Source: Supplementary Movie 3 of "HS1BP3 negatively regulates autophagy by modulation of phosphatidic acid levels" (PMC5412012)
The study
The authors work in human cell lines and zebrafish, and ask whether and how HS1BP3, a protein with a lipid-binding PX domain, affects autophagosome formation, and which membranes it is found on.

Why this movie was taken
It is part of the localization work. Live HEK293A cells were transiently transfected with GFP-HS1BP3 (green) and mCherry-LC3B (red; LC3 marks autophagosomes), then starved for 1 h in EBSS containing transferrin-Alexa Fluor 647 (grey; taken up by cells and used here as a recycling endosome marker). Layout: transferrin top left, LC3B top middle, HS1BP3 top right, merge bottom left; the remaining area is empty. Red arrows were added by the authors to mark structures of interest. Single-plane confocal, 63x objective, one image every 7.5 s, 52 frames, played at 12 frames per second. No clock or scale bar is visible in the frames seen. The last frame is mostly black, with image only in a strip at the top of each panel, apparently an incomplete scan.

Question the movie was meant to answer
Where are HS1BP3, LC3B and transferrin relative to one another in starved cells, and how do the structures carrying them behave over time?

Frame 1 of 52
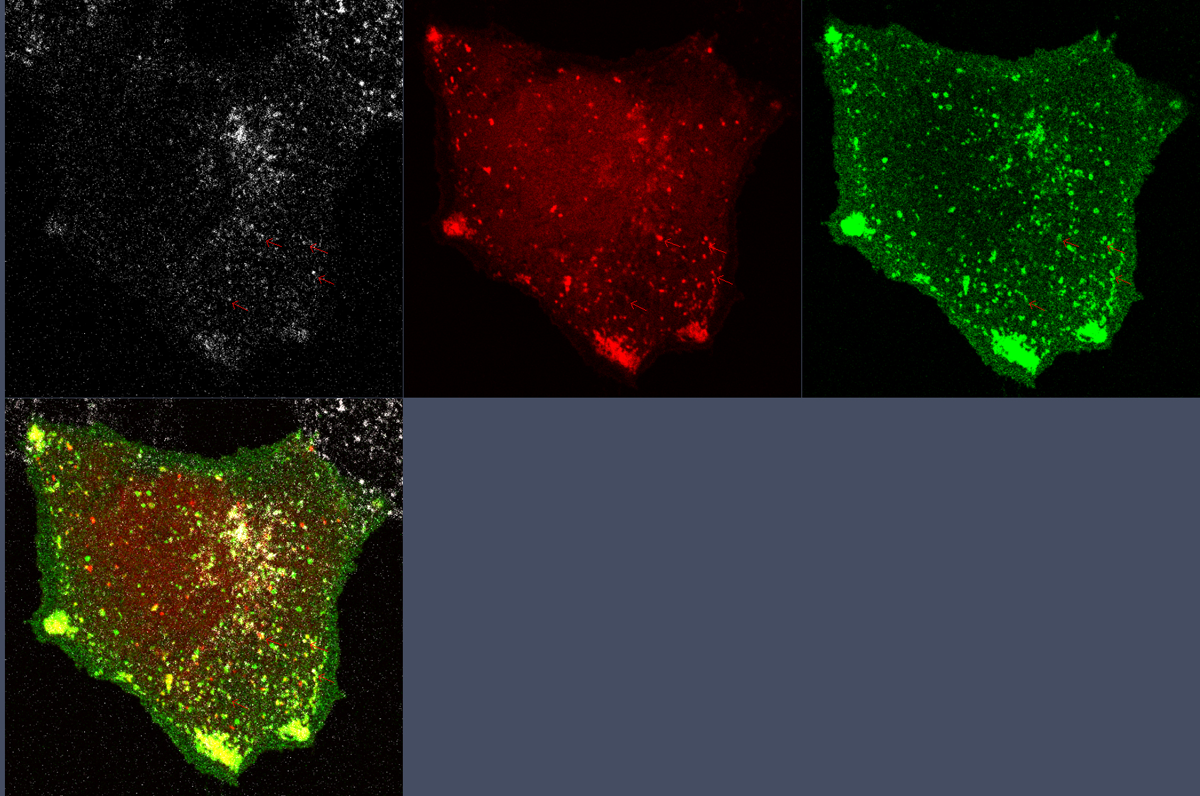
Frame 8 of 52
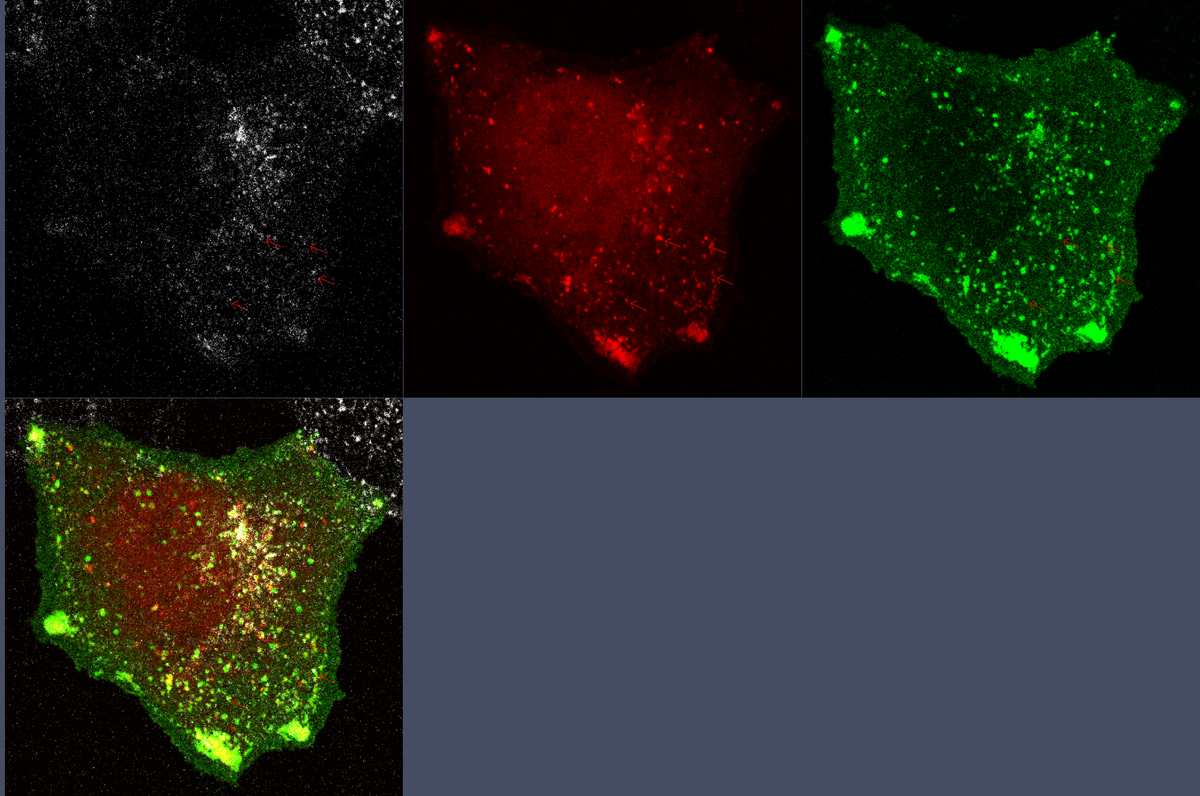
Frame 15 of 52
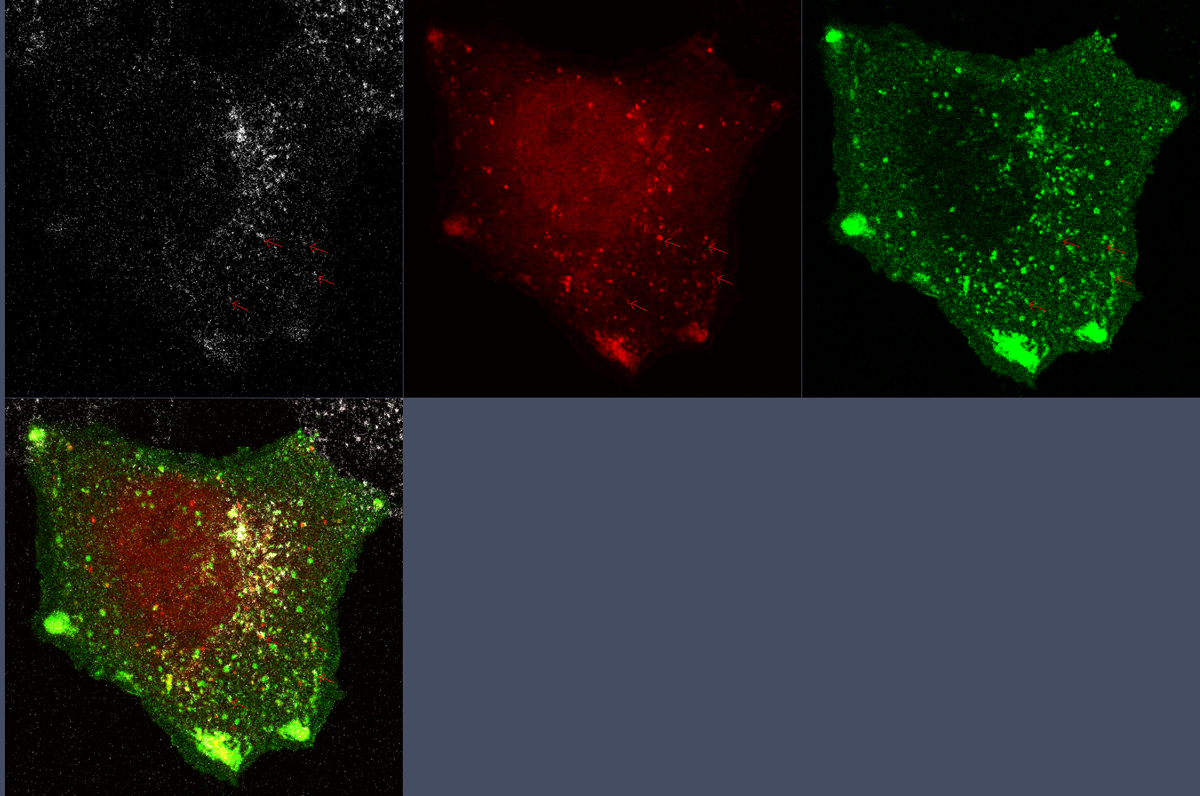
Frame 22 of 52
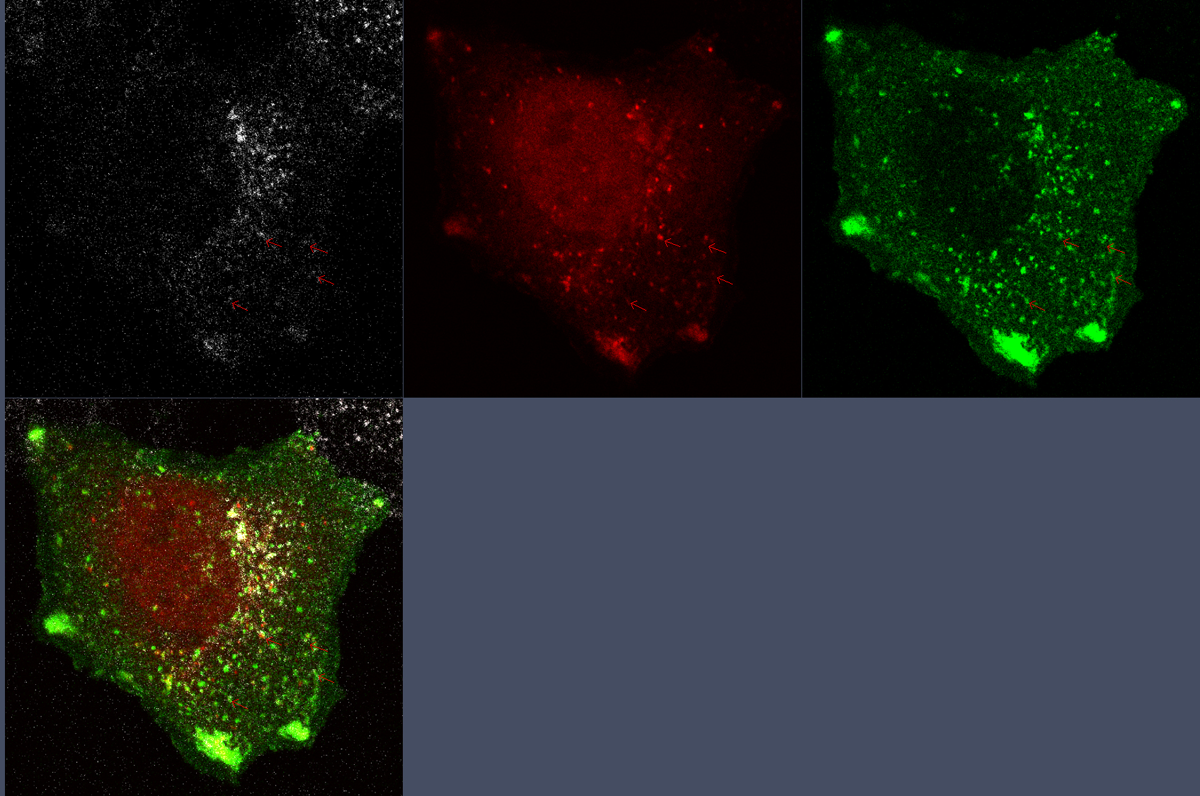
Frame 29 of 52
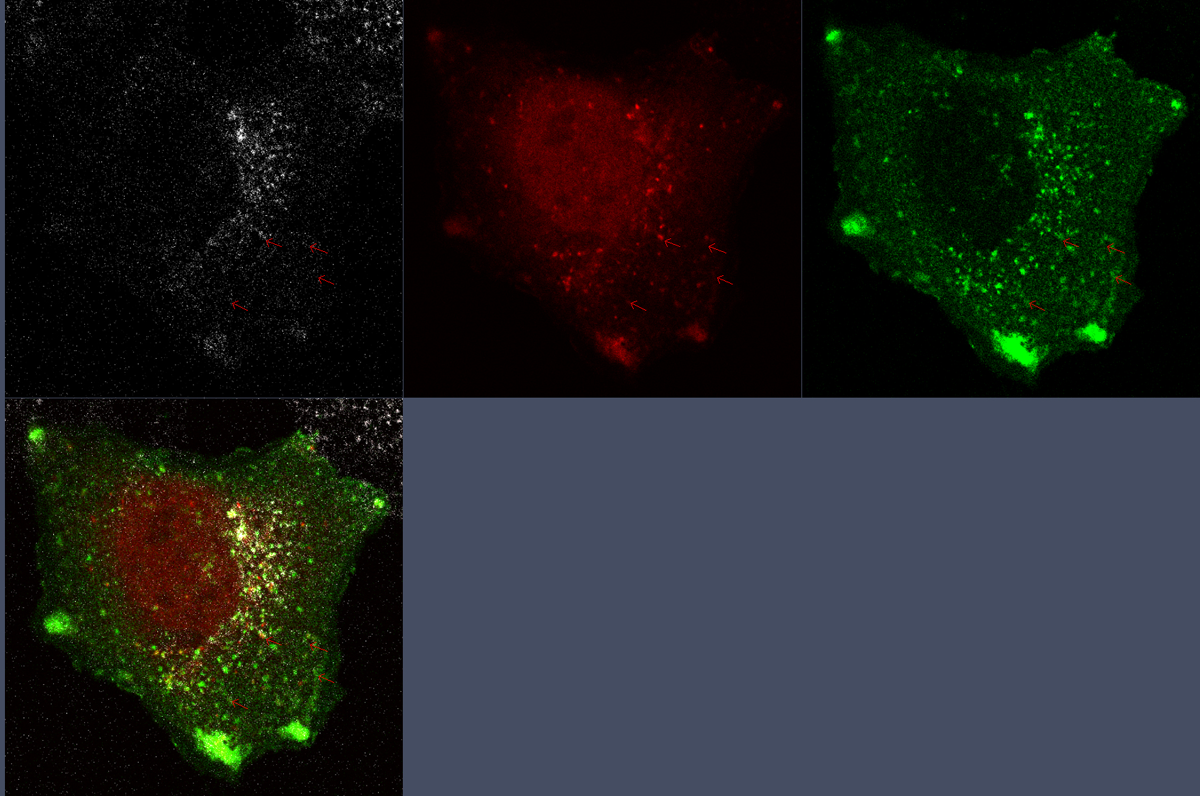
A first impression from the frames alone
Almost all vesicles are parked for over six minutes, with practically no directed transport. Seen: at steady focus, at least 95% of the bright tracked puncta stay within a punctum's width over each 52 s or so, and they return at their old positions after the focus jump. Known: recycling carriers and autophagosomes in living cells normally include a fraction that runs along microtubules, and the notes report much more change in the companion Atg16L1 and PLD1 movies. Inference: overexpressed HS1BP3 might tether or crosslink carriers, perhaps to actin. Depolymerised microtubules, cooling, energy loss, phototoxicity or crowding in this one cell are equally open explanations. Untransfected neighbours in the same field could serve as a control, but their transferrin motion has not been measured.

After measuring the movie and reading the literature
Frozen vesicles, but neighbouring cells are frozen too
In this one movie the vesicles really do stay put for over six minutes, but so do those in the neighbouring cells that have almost no green protein, so the stillness more likely reflects the state of that dish than the protein; the paper also labels this same cell as expressing a different protein in a supplementary figure.

What could not be tested comes first. There is one field, its temperature and viability are unknown, and the neighbour evidence is small: 7 transferrin tracks and three patches without visible cell outlines. The injected-mover test was run only in the green channel. So the stillness is seen; its cause is inferred.

Vesicles in a living, starved cell normally wander, and some run along microtubules. In Supplementary Movie 3 they do neither. None of 99 green tracks was directed, although the tracker recovered 29 of 30 artificial runners of typical brightness. LC3 and transferrin spots also stay put, and the pattern returns after the focus jump. The frames are not copies and drift is below a pixel. The reader's '95%' was not reproduced: 75% of green spots are re-found after 52 s, but only 83% after one frame, so detection losses explain much of the gap.

The companion movies differ. In Movies 1 and 2, 40-63% of Atg16L1, LC3 and transferrin tracks shift more than 5 px within four frames, against 1-8% here. One channel goes the other way: 0 of 9 PLD1 tracks in Movie 2. The movies were not matched for brightness or noise.

The key control is in the same field. If HS1BP3 pinned the carriers, those in neighbours with almost no green should move. In 3 of 3 patches they do not: the pattern keeps 94, 95 and 99% (the last weak) of its one-frame correlation after 52 s, against 96% in the transfected cell, and 0 of 7 neighbour tracks exceed 5 px. Movie 1's neighbour moves (5 of 21, or 24%). This meets the reader's own refutation. Slight neighbour green above background leaves low expression possible. A field-wide state is the best explanation, about 85%; cold, death, energy loss, light damage and fixation cannot be told apart.

Supplementary Fig. 5c adds a problem. By eye it shows the Movie 3 cell as GFP-PLD1 and the Movie 2 cell as GFP-HS1BP3, the reverse of the captions. Fixed cells lean towards the figure, Fig. 3b less so. If the figure is right, the HS1BP3 cell is a moving one.

The reviewer response says spots 'traffic to and fuse with' LC3 compartments. This movie does not show it: no directed track, and the spots at all 4 arrows sit still by eye. Nothing is claimed about Movies 1 and 2.

SNX19 and myosin-Vb are known ways to hold vesicles; nothing here adds a case. The practical lesson is not to use this movie for dynamics and to check its label.

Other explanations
1. Overexpressed HS1BP3 tethers carriers (about 4%). Against: 3 of 3 neighbour patches with almost no green are still, the reader's own refutation test. Supplementary Fig. 5c labels this cell GFP-PLD1 and the moving Movie 2 cell GFP-HS1BP3. For: HS1BP3 binds cortactin; the PX protein SNX19 restricts endolysosome motility.
2. Overexpressed PLD1 stops transport, if the figure label is right (about 2%). Same objection.
3. Starvation alone (about 4%). Movies 1-2 had the same 1 h EBSS and move (2 of 2).
4. Sampling too slow (about 4%). Fast carriers would be missed at 7.5 s; Movies 1-2 at 5.3-5.8 s show displaced spots, and slow wandering is missing here too.
5. Repeated or averaged frames (<1%): noise is independent.

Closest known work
Nearest: PMC8316374 (passages opened): SNX19, a PX protein, tethers endolysosomes to the ER and lowers motility. Same: PX protein, reduced motion. Differs: SNX19 is ER-anchored and binds PI3P; here neighbours with almost no green are still too. 
PMC2533098 (passages opened): myosin-Vb induced to bind actin halted nearly all motion of myosin-Vb-decorated particles. Differs: deliberate manipulation.
PMC13399123 (passages opened): HS1BP3-cortactin in cancer; nothing on vesicle motility in passages read.
PMC8718804 (opening of abstract only): blue light alters PC3 cell motility.
Left as new: no biology; only the notes that this movie shows no directed transport and that its label disagrees with Supplementary Fig. 5c.

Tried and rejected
Repeated or averaged frames: rejected. Stage drift: <=0.7 px. Tracker blind to motion: first injection 2/20 with spots too dim; redone at typical spot brightness, 29/30. Five green jumps of 4.8-8.8 px in the loose tracking: each starts and ends within about 6 px, read as linking errors, none passes the directed test. Edge blisters as proof of death or fixation: not used, because contour shifts are 0-4 px, mixed in sign and confounded by focus. Block analysis in Movie 2: some blocks score 0.98-1.0; several coincide with the authors' fixed white arrows, which that analysis did not mask, so it is not used for contrast. One Movie 1 neighbour block is also fairly still (0.86). Literature searches on ATP loss, temperature and fixation gave no direct match.

